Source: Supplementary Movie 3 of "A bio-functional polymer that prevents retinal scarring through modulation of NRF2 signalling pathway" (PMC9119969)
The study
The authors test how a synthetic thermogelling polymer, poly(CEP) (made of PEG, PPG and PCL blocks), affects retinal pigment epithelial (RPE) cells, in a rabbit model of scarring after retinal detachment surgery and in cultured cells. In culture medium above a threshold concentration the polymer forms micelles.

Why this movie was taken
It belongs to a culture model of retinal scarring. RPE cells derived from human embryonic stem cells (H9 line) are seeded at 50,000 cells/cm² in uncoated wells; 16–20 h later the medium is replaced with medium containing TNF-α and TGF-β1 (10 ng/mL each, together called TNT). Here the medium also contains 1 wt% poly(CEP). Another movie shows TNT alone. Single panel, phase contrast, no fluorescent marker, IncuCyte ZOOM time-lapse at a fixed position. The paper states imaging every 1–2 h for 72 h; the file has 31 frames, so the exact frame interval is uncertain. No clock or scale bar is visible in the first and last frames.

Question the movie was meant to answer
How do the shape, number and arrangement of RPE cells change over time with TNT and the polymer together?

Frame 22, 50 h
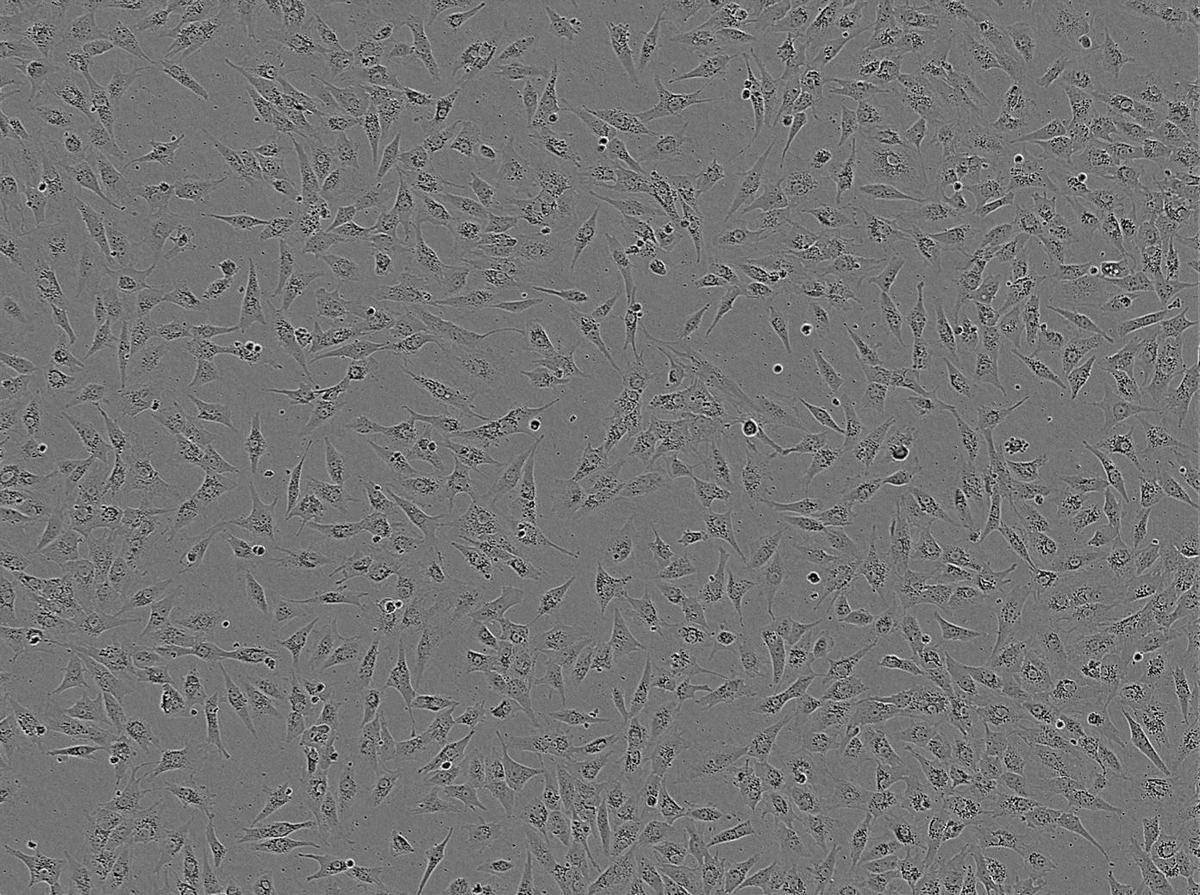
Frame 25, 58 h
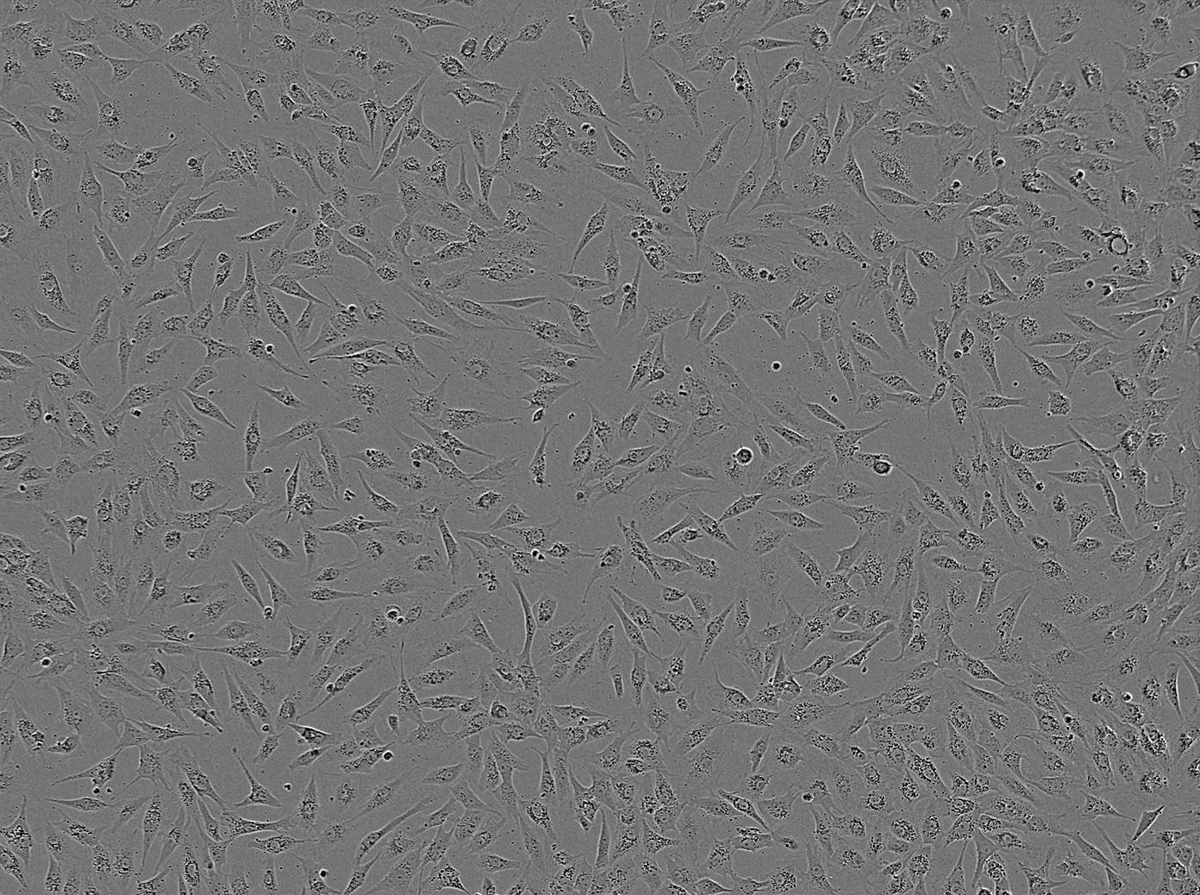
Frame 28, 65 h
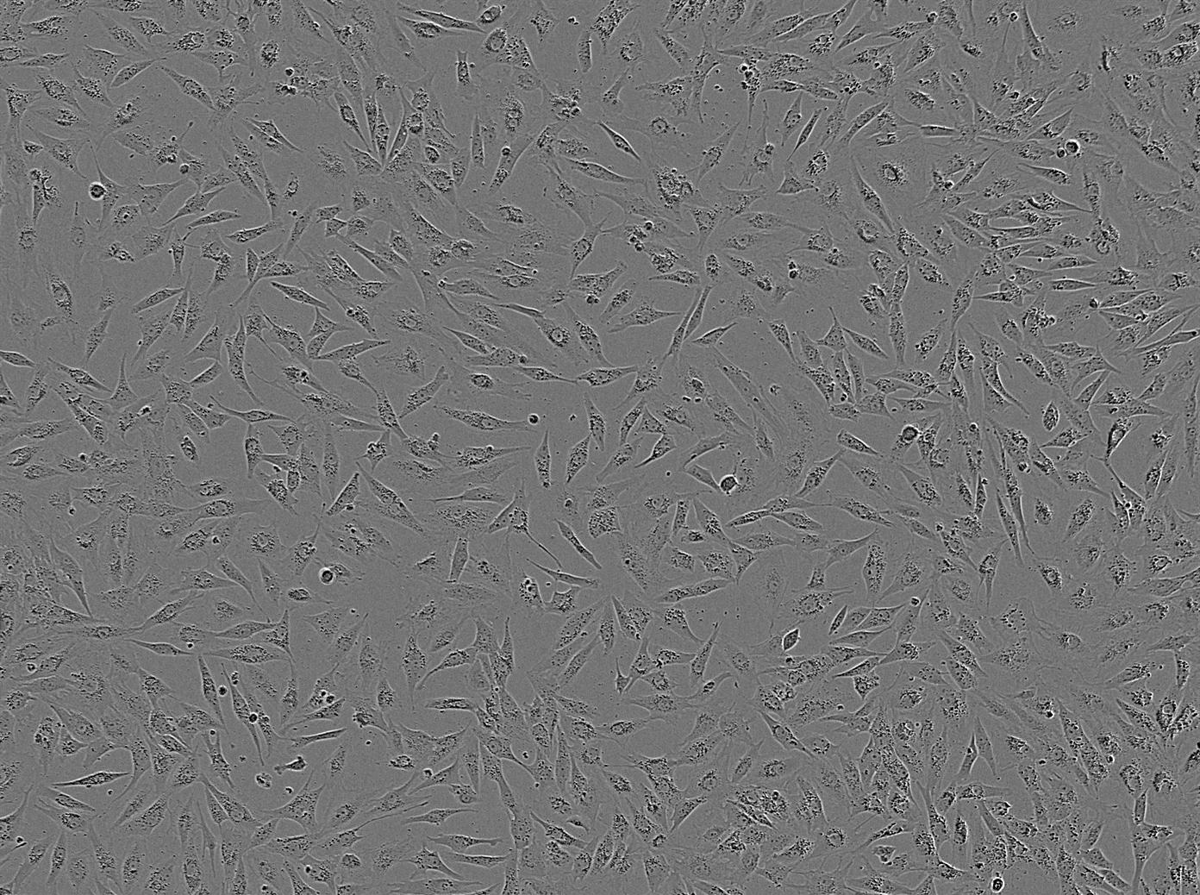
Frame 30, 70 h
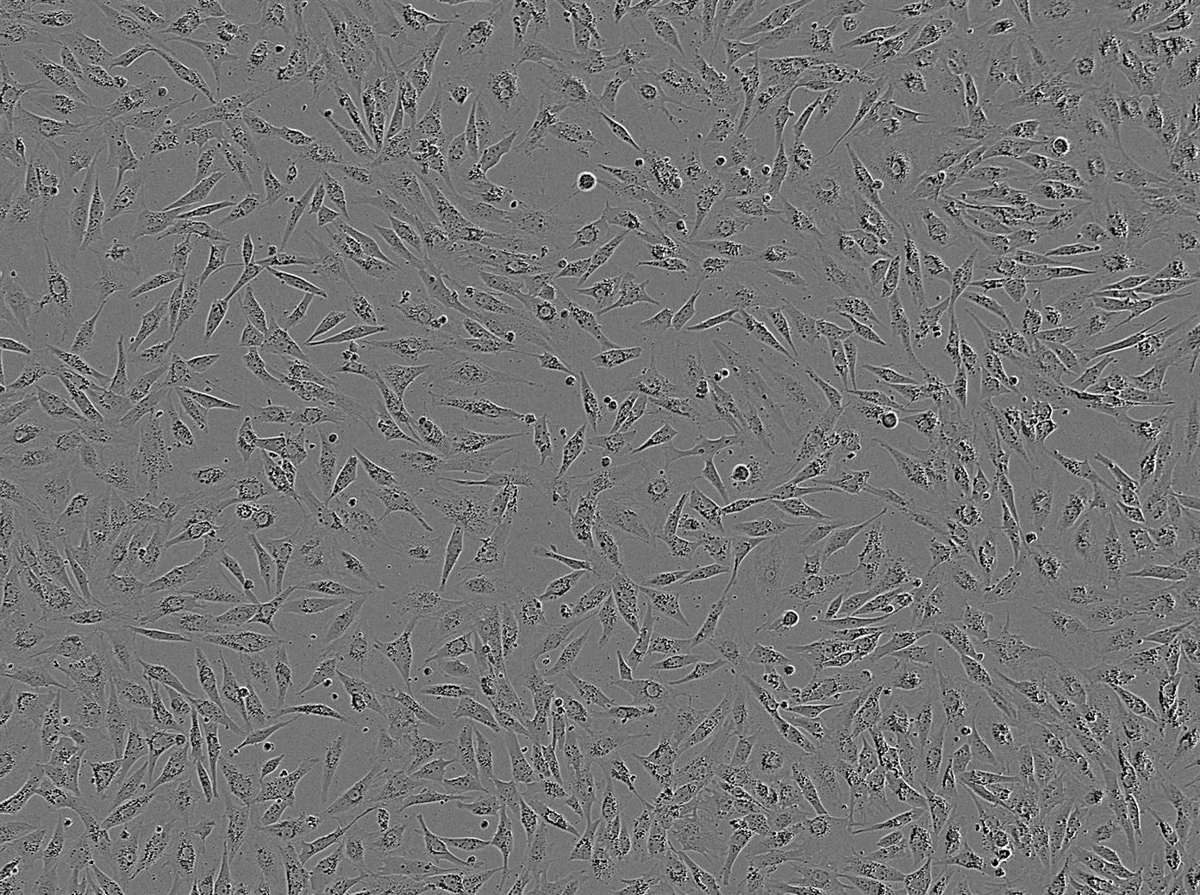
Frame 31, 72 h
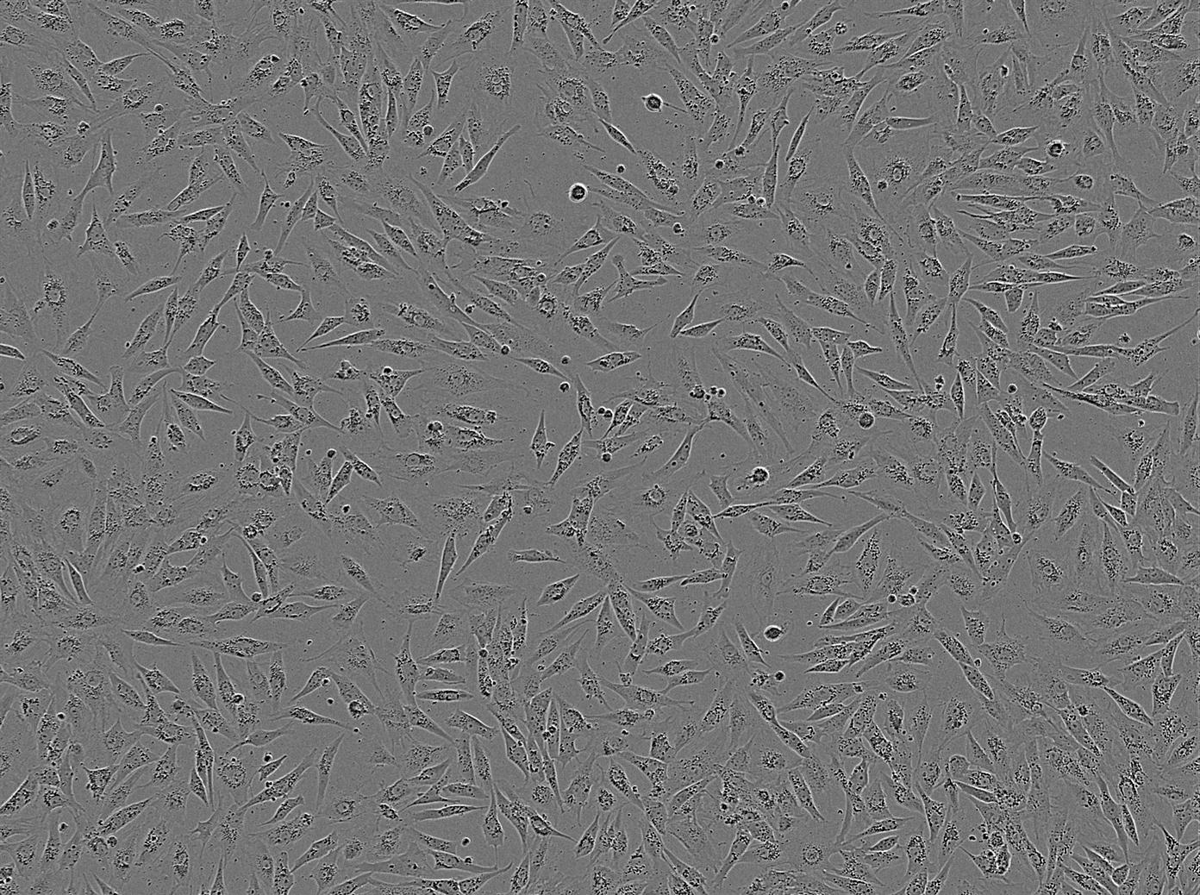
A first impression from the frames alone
A point where spindle tips converge persists late: a possible aborted precursor of a contractile focus. Seen: from about 55 h several elongated cells meet tip to tip at one node, and a node with long processes leading into it is still recognisable at 67-72 h, shifted slightly. Other small fan-like or radial groupings appear elsewhere in the field at 60-72 h. No dense clump forms. The notes report that TNT-alone cells draw into radiating foci at about 50-60 h before collapse. Inference: polymer-treated cells may still make the radial geometry that precedes contraction without enough tension, crowding or matrix to collapse. That would separate nucleation of foci from their collapse, and leaves delay as well as block possible.

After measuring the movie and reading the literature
Three star-shaped cell groups without clumping
In one recording of retinal pigment cells given scarring signals plus a protective polymer, three small star-like cell groups formed and none became crowded or clumped by 72 h, but whether they are stalled scar centres or ordinary alignment of long cells is untested.

RPE cells given TNF-alpha and TGF-beta1 (TNT) turn spindle-shaped, gather and contract into balls. With 1 wt% poly(CEP) they stay spread. The first reader saw spindle tips meeting at one point and asked whether it was a contractile focus that never matured.

First, the tests that went against a strong reading. The named point does not last: its radial score falls from 0.50 at frame 23 to 0.19-0.28 at frames 30-31. I also expected TNT foci to crowd first and become radial afterwards. At the clearest focus that is so, but over 14 crowded sites crowding came first in 3, radial order first in 5, together in 1, and radial order never settled in 5. I therefore make no general claim about order. Tension, matrix and fate after 72 h cannot be tested in these files.

What is seen: three other places in the polymer movie are radial in frames 24-31, one in all 8 frames, one in 5 and one in 2. The strongest, at lower left, rises from 0.54 to 0.71. The best aster per frame beats all randomised fields in 5 of 8 frames, not in frames 25-27, and spiral control patterns last about as long. None of the three becomes crowded: 0 of 15 site-frames reach the top quarter for texture, a proxy for crowding. By eye the tips point at a pale spread cell, whose role is untested.

Are these stalled foci? In TNT alone, 12 early radial sites mark later crowded places no better than chance (1 of 12 in the top tenth). Later, radial order and crowding do coincide in TNT (r=0.29) but not with polymer (r=-0.02). This favours ordinary alignment of long cells over an early stage of contraction, but only moderately: the early TNT sites are brief, weak forward links exist, and each condition is one field. The reader's separation of radial geometry from collapse holds as a description; 'precursor' and 'delay' are not shown.

The paper reports no membranes at 1 wt%. One of three polymer+TNT stills, the 10 wt% insert in Fig. 2e, shows an aster its caption does not mention; the 1 wt% stills in Figs 2e and 6h show no clear one. Contracting RPE masses under TNT are known (PMC6499805), as are radial defects in spindle-cell layers (PMC10372565). What is left as new is small: three uncrowded asters in one polymer-treated field.

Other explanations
1. Aborted precursor (the reader's): about 25%. For: radial order first at 5 of 14 TNT clusters; arms precede collapse; lower SNAI1, COL1A1 and FN1 with polymer + TNT (Fig. 4) would fit missing matrix. Against: early TNT radial sites mark later crowded places no better than chance (1 of 12 top decile); 0 of 3 polymer asters gained crowding.

2. Chance alignment in an increasingly ordered spindle layer: about 15% for the set, probable for the reader's node and possible for C (2 of 8 frames). For: 3 of 8 frames within chance; spiral controls have similar track lengths. Against: 5 of 8 frames beat every randomised field.

3. Delay, not block: cannot be tested in 72 h; overlaps rival 1.

4. Imaging artefact: under 5%. Registered, seen by eye in several frames, and a similar aster in an independent still.

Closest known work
Nearest: PMC6499805 (passages read): same TNT cytokines on adult human RPE, 72 h time-lapse, four stages, contracting masses that recruit cells, p38 inhibition blocks them. Left as new: three scored radial groups that stay uncrowded under an anti-scarring polymer; the passages read do not score radial order.

PMC10372565 (passages read): +1 defects imposed by ridges on 3T6 fibroblasts, with higher density at the core; its introduction cites mounds at +1 defects. Differs: imposed pattern; here cores are not crowded (3 of 3).

PMC8478414 (passages read): radial alignment in confined REF fibroblasts needs contractility and adhesion. Differs: confined, at the pattern edge; it leaves open that asters here are under tension.

PMC5515442 (passages read): TNF-alpha + TGF-beta2 gather ARPE-19 into piled aggregates, suppressed by AICAR; no radial order in the passages read.

PMC13594122 (opening of abstract only): ECM remodelling stabilises defects in myoblasts.

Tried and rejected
'Crowding first, arms second' as a rule for TNT foci: withdrawn, 3 crowding first, 5 radial first, 1 tie, 5 never radial of 14. 'Flat, smooth centre' for all asters: narrowed to 'not crowded'; only A becomes clearly smooth. Reader's node as the persistent case: rejected. Lifetime as proof: rejected, spiral controls similar. TNT registration after frame 20 failed; tracks in frames 20-26 unreliable, raw frames used there. Maximum texture within 45-60 px: not discriminating. Checks returned nothing and were rerun in lighter form.

